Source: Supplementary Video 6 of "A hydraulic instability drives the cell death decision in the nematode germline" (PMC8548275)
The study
The authors measure germ cell volumes and cytoplasmic flows in the gonad of living adult C. elegans hermaphrodites, model them physically, and manipulate single germ cells. The gonad is a tube of germ cells around a central shared cytoplasmic compartment, the rachis; each germ cell opens to it through a rachis bridge.

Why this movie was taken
It shows one FLUCS OUT experiment. An infrared laser scanned through a rachis bridge drives flow in one direction, pumping cytoplasm out of one germ cell for about 15-20 min; the cell is then followed for 3 h. The white arrow marks the targeted cell; the printed label shows laser ON or OFF. View: central cross-section of a paralysed young adult, strain SWG121, no RNAi. Magenta: LifeAct::mKate (F-actin). Cyan: both NMY-2::GFP (non-muscle myosin II) and Dendra-tagged histone HIS-66 (chromatin). Methods give images every 30 s, then stacks every 15 min after treatment, so frame spacing probably changes; use the printed clock (00:00:00 to 03:00:00). Scale bar 5 µm.

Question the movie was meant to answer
What, if anything, happens to the targeted cell and its connection to the rachis during and after pumping, compared with its neighbours?

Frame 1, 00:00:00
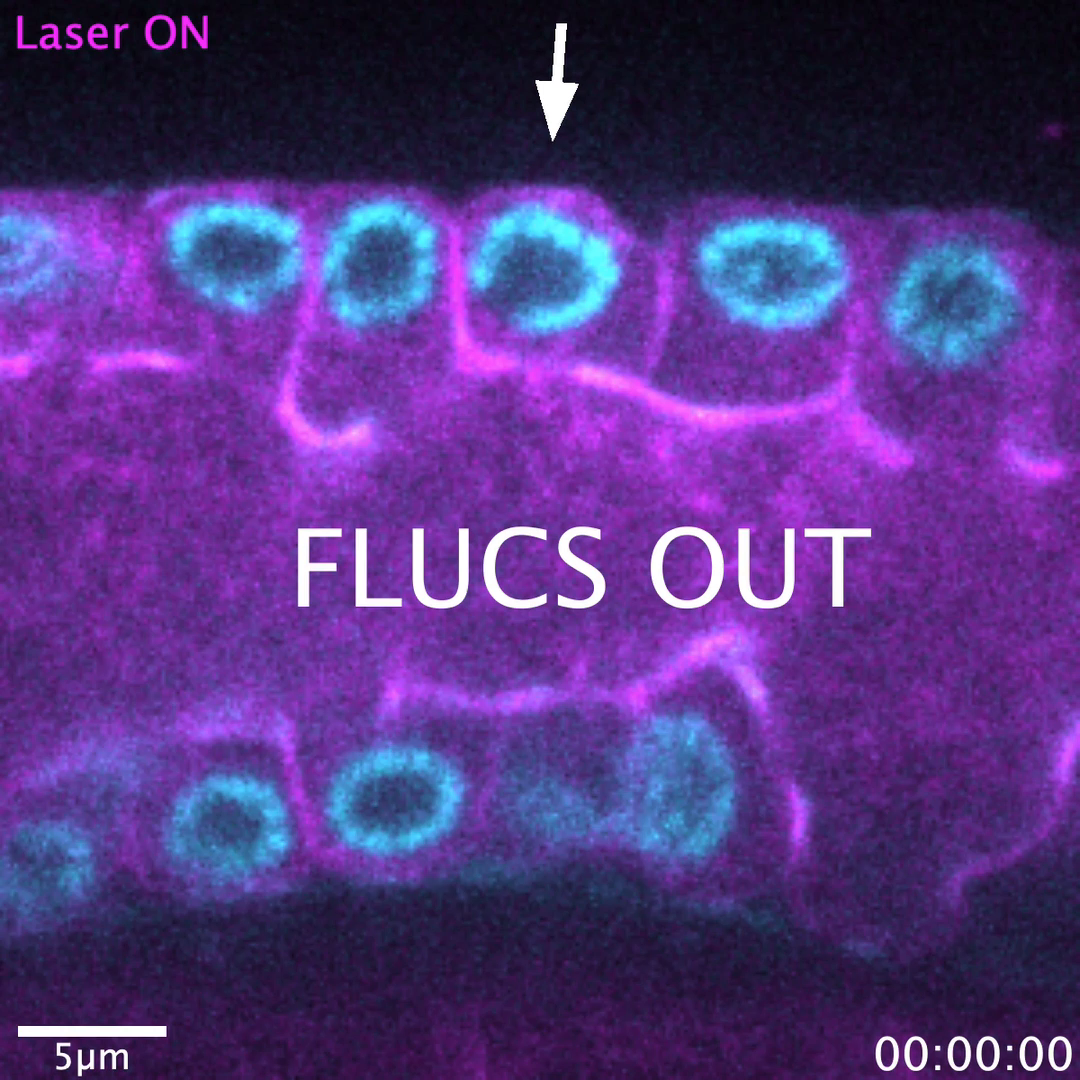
The C. elegans gonad is a syncytium in which germ cells line the tube wall and open through rachis bridges into a shared cytoplasmic core. The two rows here flank that broad rachis. Many nuclei carry HIS-66-labelled chromatin as a peripheral shell around a dark centre, probably the nucleolus, which fits pachytene. LifeAct marks F-actin along the lateral partitions and, more strongly, the rachis-facing surfaces. From other work, this lining is an actomyosin corset under myosin-dependent tension, and cytoplasm streams through the rachis from distal germ cells to growing oocytes (PMC6224597).

A germ cell's volume therefore depends on pressure, surface tension and exchange through its bridge. Pumping cytoplasm out tests whether a cell refills and keeps its bridge, or whether volume loss feeds on itself.

The laser has just been switched on, so this is effectively the baseline. The targeted cell still looks full, with an intact nucleus, a width of about 7 µm and a cross-section of about 36 µm². A short, dim gap of about 2 µm in its rachis-facing F-actin is probably its bridge; the left-hand neighbour has a wider gap. The right-hand neighbour's lining looks continuous, but its bridge may lie outside this plane. NMY-2 shares a channel with the much brighter chromatin, yet it can be read on the rachis lining, where no chromatin lies: myosin follows the LifeAct-labelled lining, is scarce on the lateral partitions and is only slightly stronger beside the bridge.

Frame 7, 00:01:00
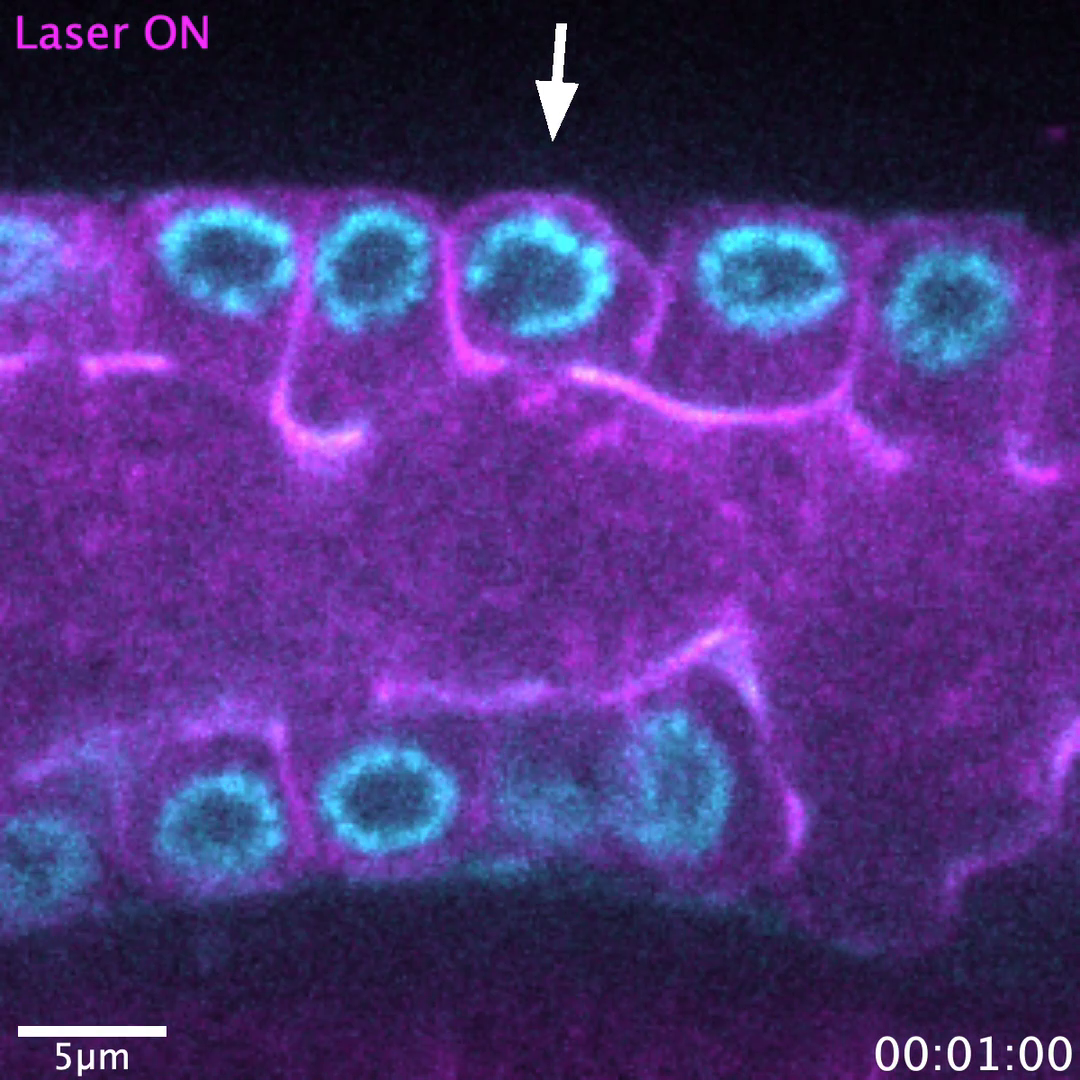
The imposed flow is probably already passing through the targeted cell's bridge, but the cell has not yet measurably emptied. At the start, faint LifeAct-labelled material spanned the gap in its rachis-facing lining. By 30 s the gap has cleared and a small F-actin patch lies just on the rachis side, where it remains at 1 min. Outward flow could have swept loose actin from the opening, although a slight focal shift could also expose a clearer gap. Either way, the bright lining ends flanking a clear gap support the earlier identification of the bridge, and the opening shows no sign of closing.

The cell keeps its nucleus and roughly its width. By 1 min its partition with the right-hand neighbour looks more curved, bowing toward that neighbour, so it is not yet being pushed inward as volume loss would predict. This may be local reshaping or a change of plane. The neighbours look essentially unchanged.

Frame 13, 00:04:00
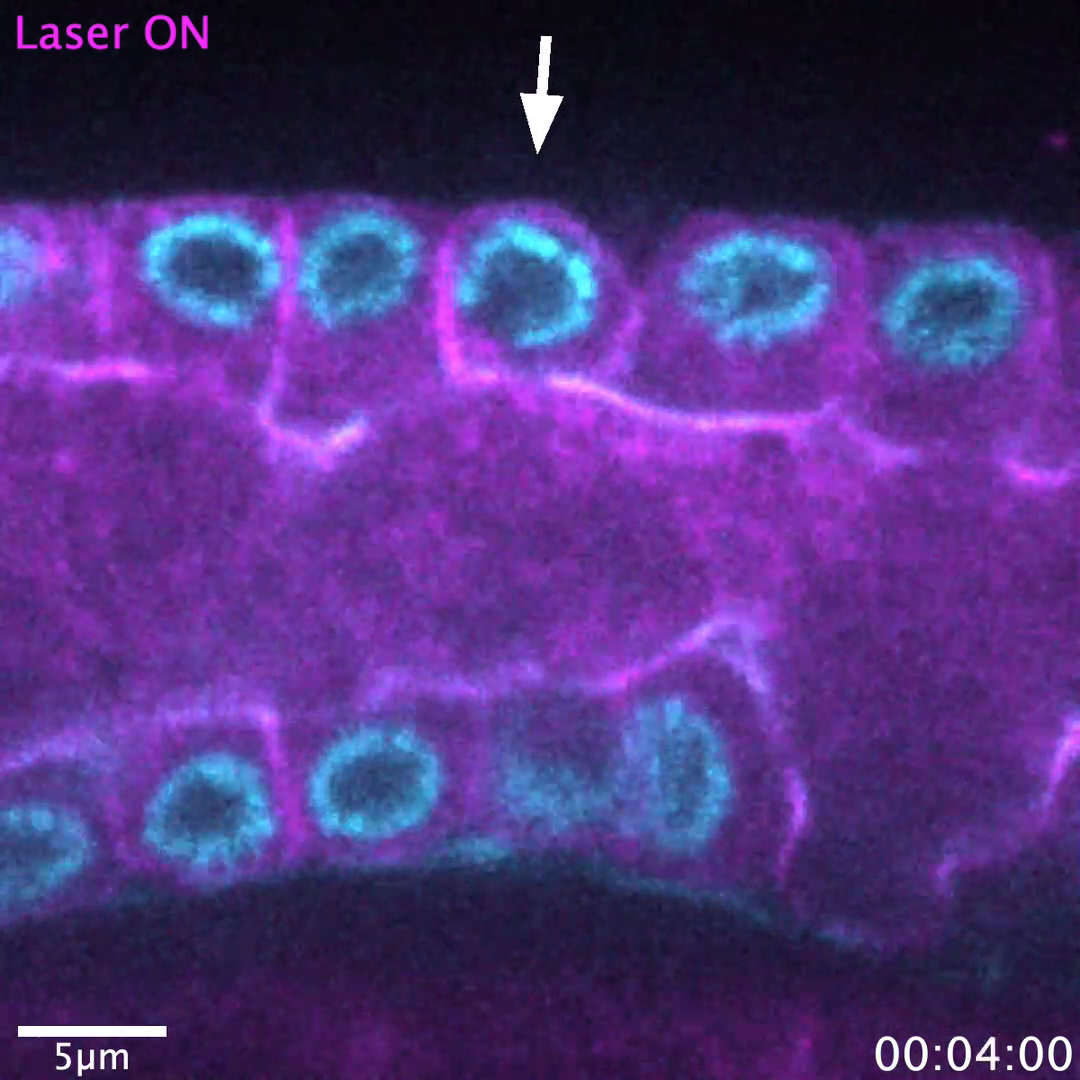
The targeted cell is now losing cytoplasm. Its LifeAct-outlined cross-section shrinks steadily from about 36 µm² at 1 min to about 31 µm², roughly 14%. The loss is on the side facing the right-hand neighbour: the shared partition has moved back toward the targeted nucleus and lost much of its outward bow, and the notch between the two cells at the gonad's outer surface reaches deeper, so the bulge at 1 min was transient. The HIS-66 shell keeps about the same size, so the shrinkage is in the cytoplasm, as expected if fluid leaves while the nucleus stays behind. A single plane cannot give volume, but the frame-by-frame decline is hard to explain by drift alone.

The bridge persists, although the LifeAct-rich lips flanking it look slightly closer, from roughly 2.2 to 1.8 µm. NMY-2 beside the bridge shows no net rise yet, so the shrinkage comes before any clear build-up of myosin and is more easily put down to the imposed outflow. LifeAct patches remain in the rachis nearby; whether they came from this cell is unclear. The left-hand neighbour keeps its wide opening, and neither neighbour shows comparable shrinkage.

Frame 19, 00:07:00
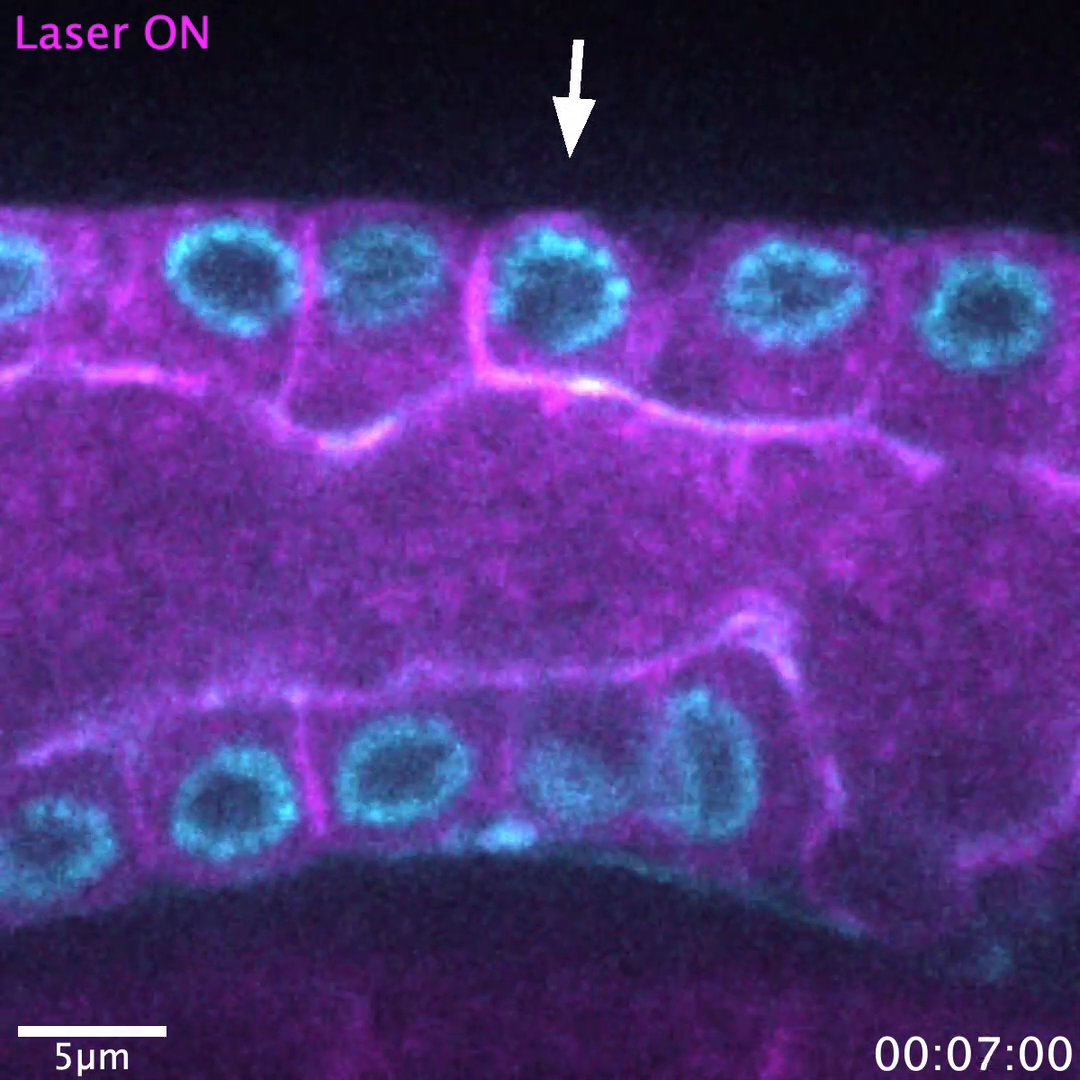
The targeted cell's bridge margin gathers myosin and its opening becomes nearly closed while outward pumping continues. Between about 4.5 and 6 min, NMY-2 at the lip on the right-hand neighbour's side rises from about twice to nearly three times its level along the adjacent lining, and becomes a compact patch about 1.2-1.4 µm long. Over the same time F-actin begins to span the gap, at about 5 min, and by 7 min the lining between the lips is nearly as bright as the lips themselves. Local myosin recruitment or compaction would supply the contraction needed to narrow the bridge, and it follows the first loss of volume, so it is probably a response to emptying rather than its trigger.

Closure is not secure, because the left-hand neighbour's wider opening also becomes spanned by fainter F-actin and its nucleus dims, so the plane has probably shifted. That neighbour's lining gains no NMY-2, which makes the myosin patch distinctive of the targeted cell, but a narrower bridge could persist out of plane.

The targeted nucleus keeps nearly its size. Its right-hand partition is now faint, so further volume loss in this interval remains tentative.

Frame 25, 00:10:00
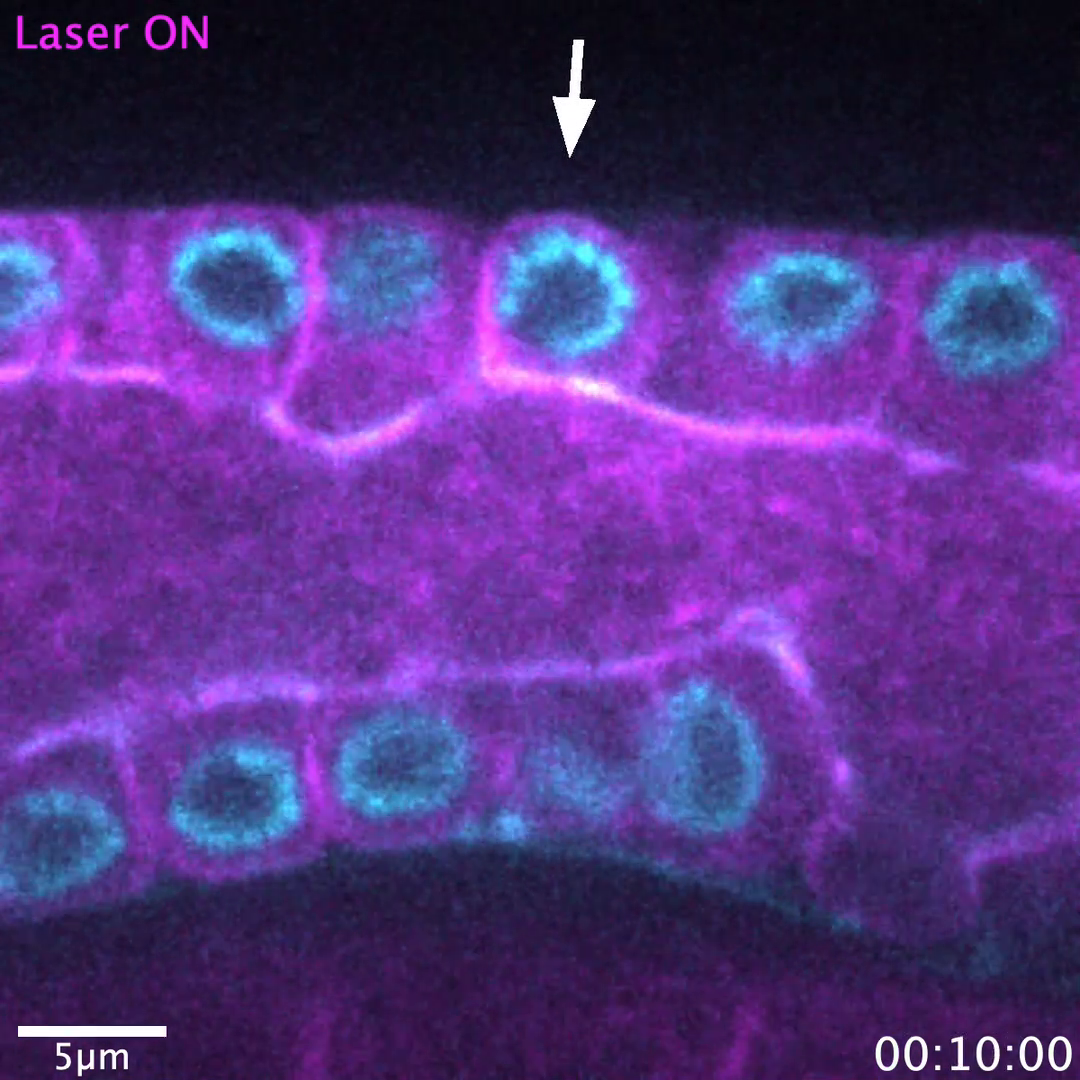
The targeted cell now holds little cytoplasm beyond its nucleus in this plane, and its rachis-facing side stays sealed. Its right-hand partition, faint at 7 min, can be followed again as a LifeAct-labelled arc around the nucleus, leaving a rim of about 1 µm or less there, while the HIS-66 shell is nearly unchanged. The cell's cross-section is about 25-26 µm², some 30% below its starting value. From about 8.5 min it barely changes; because the partition was so faint earlier, how much was lost just before then is uncertain.

The NMY-2-rich focus at the margin of the former gap persists throughout at about three times the level of the adjacent lining, so the narrowing is not a brief flicker. A bridge farther right along the same row stays visibly open, which argues against a general loss of openings. Probably, local actomyosin contraction holds the narrowed bridge shut against a cell with little left to expel. But the left-hand neighbour's nucleus dims further, so focal drift continues, and a small bridge outside this plane could still carry flow. Neither immediate neighbour shows similar rounding around its nucleus.

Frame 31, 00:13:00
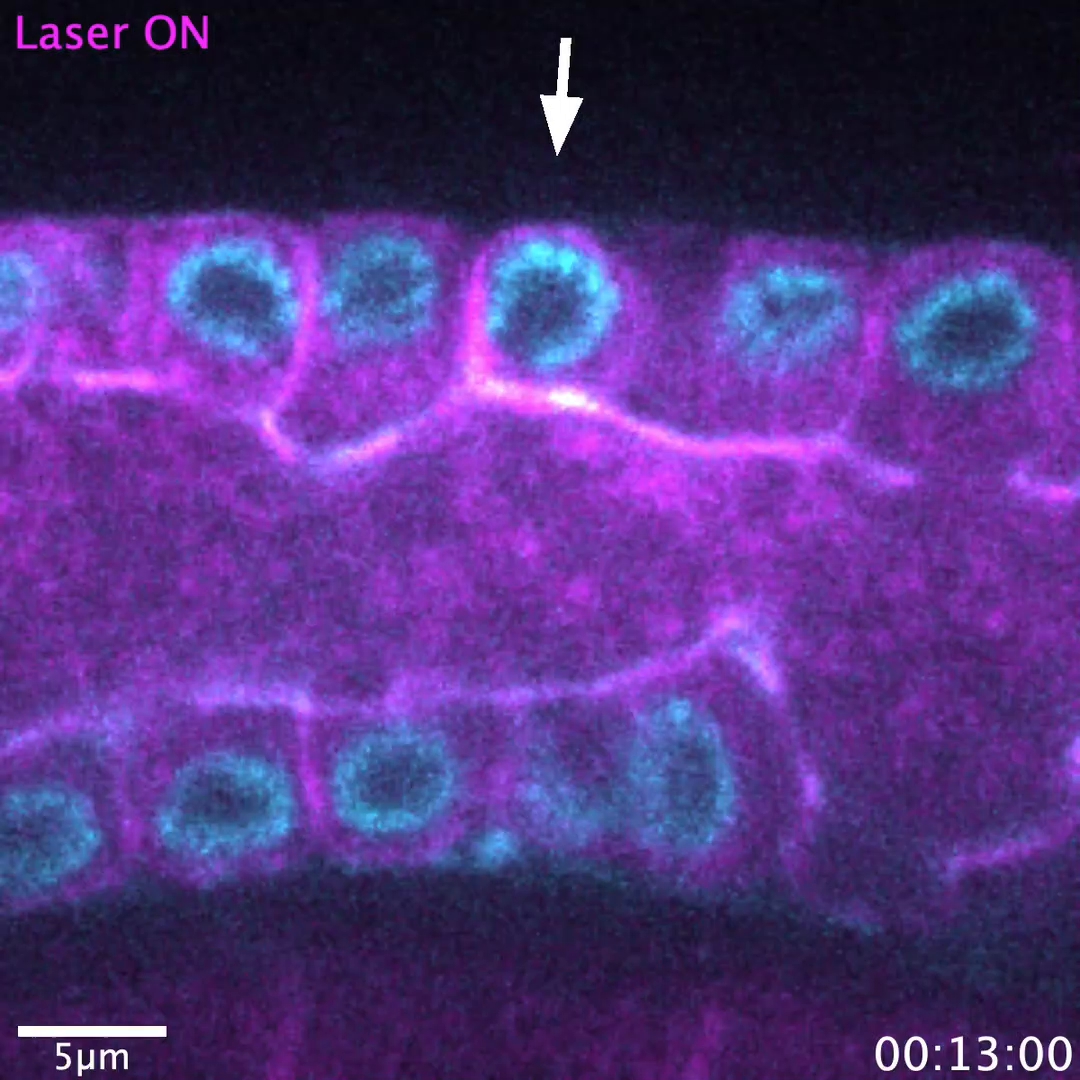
The targeted cell seems to have settled into a compact state with its rachis-facing side closed, even though pumping continues. Its F-actin lining stays continuous, and the NMY-2-rich patch at the former gap lengthens from about 1.5 to 1.8 µm by 11.5 min and then holds. This fits a modest further recruitment of myosin to a constricted bridge, although a focus change could also enlarge it; LifeAct there is at its display limit, so added actin cannot be judged. The cell's cross-section changes only from about 25.5 to 24.5 µm² and the HIS-66 shell keeps nearly its size, with only a thin cytoplasmic rim between nucleus and right-hand partition, so no clear further loss is measurable. Probably little mobile cytoplasm is left to expel, or the narrowed bridge now resists flow.

The left-hand neighbour's nucleus becomes clearer while the right-hand one's dims, so the plane is still shifting. The targeted closure survives that shift, which makes a purely focal explanation less likely, but an off-plane opening remains possible. The bridge farther right stays open and widens from roughly 2 to 3 µm, perhaps also because of the plane. Neither adjacent cell rounds up around its nucleus.

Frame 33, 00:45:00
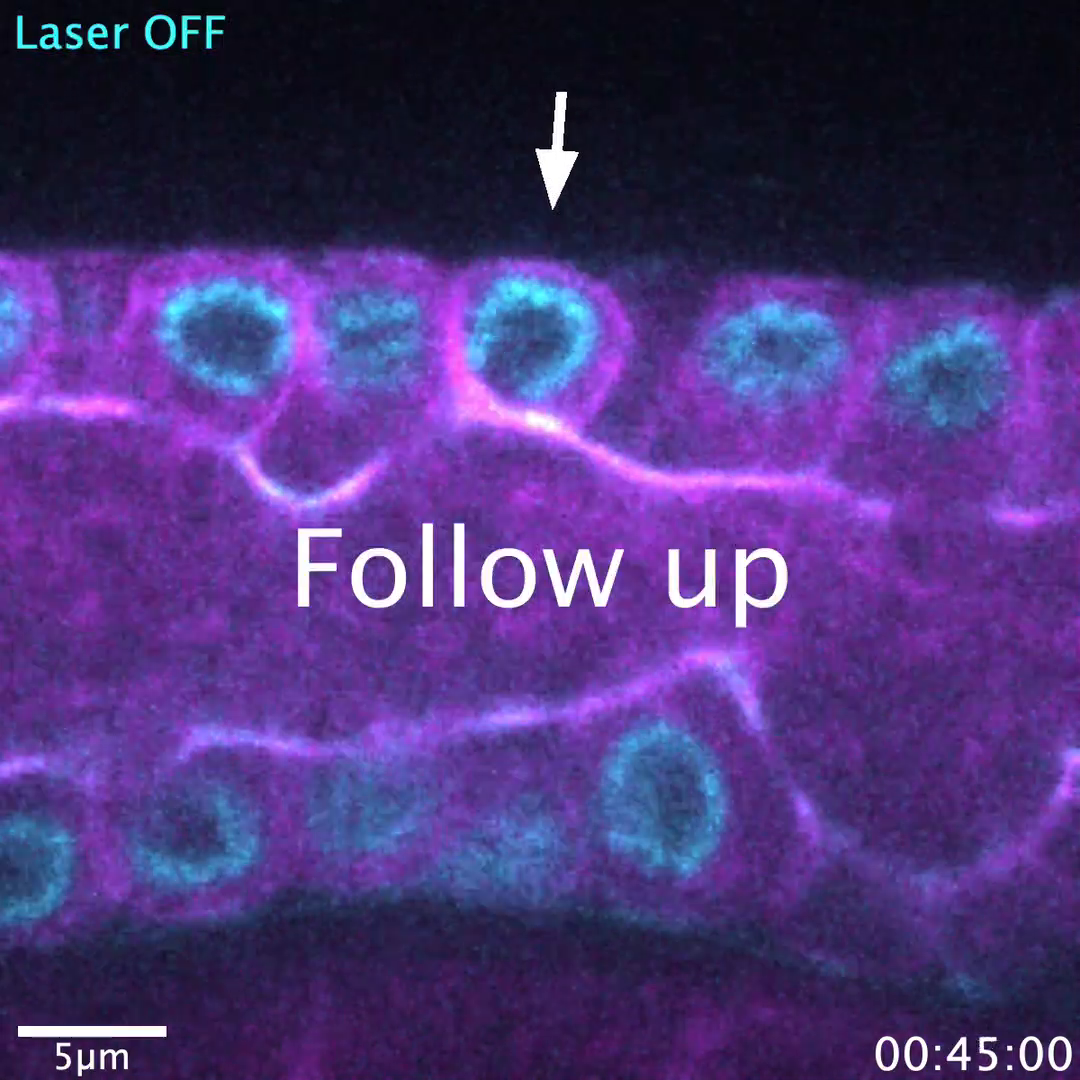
The targeted cell stays compact instead of refilling, although outward pumping has stopped. The interval after 13:30 was not imaged, but by protocol the laser has probably been off for about 25 min or more. LifeAct still outlines a cell about 5.5-6 µm across, with a cross-section of about 24 µm², the same as at 13 min. The clearer right-hand arc leaves a rim of about 1 µm or less around an intact HIS-66 shell, with no chromatin condensation to suggest death.

The rachis-facing lining remains continuous, and its NMY-2-rich focus persists at the same size without imposed flow. Closure therefore probably no longer depends on the laser: a sealed or very narrow bridge could block refilling, and the stable myosin patch could be what holds it shut. Lasting laser damage is another possibility.

A LifeAct-poor wedge now separates the targeted cell's rounded right side from the right-hand nucleated cell, so the space it gave up has been taken over rather than left empty. The bright patches in the nearby rachis have largely dispersed, perhaps because pumping ended. The left-hand neighbour's lining fades out beside the targeted cell, probably exposing its bridge again, and the bridge farther right remains open. Nuclei in the opposite row show that the plane has shifted, so an off-plane opening is still possible.

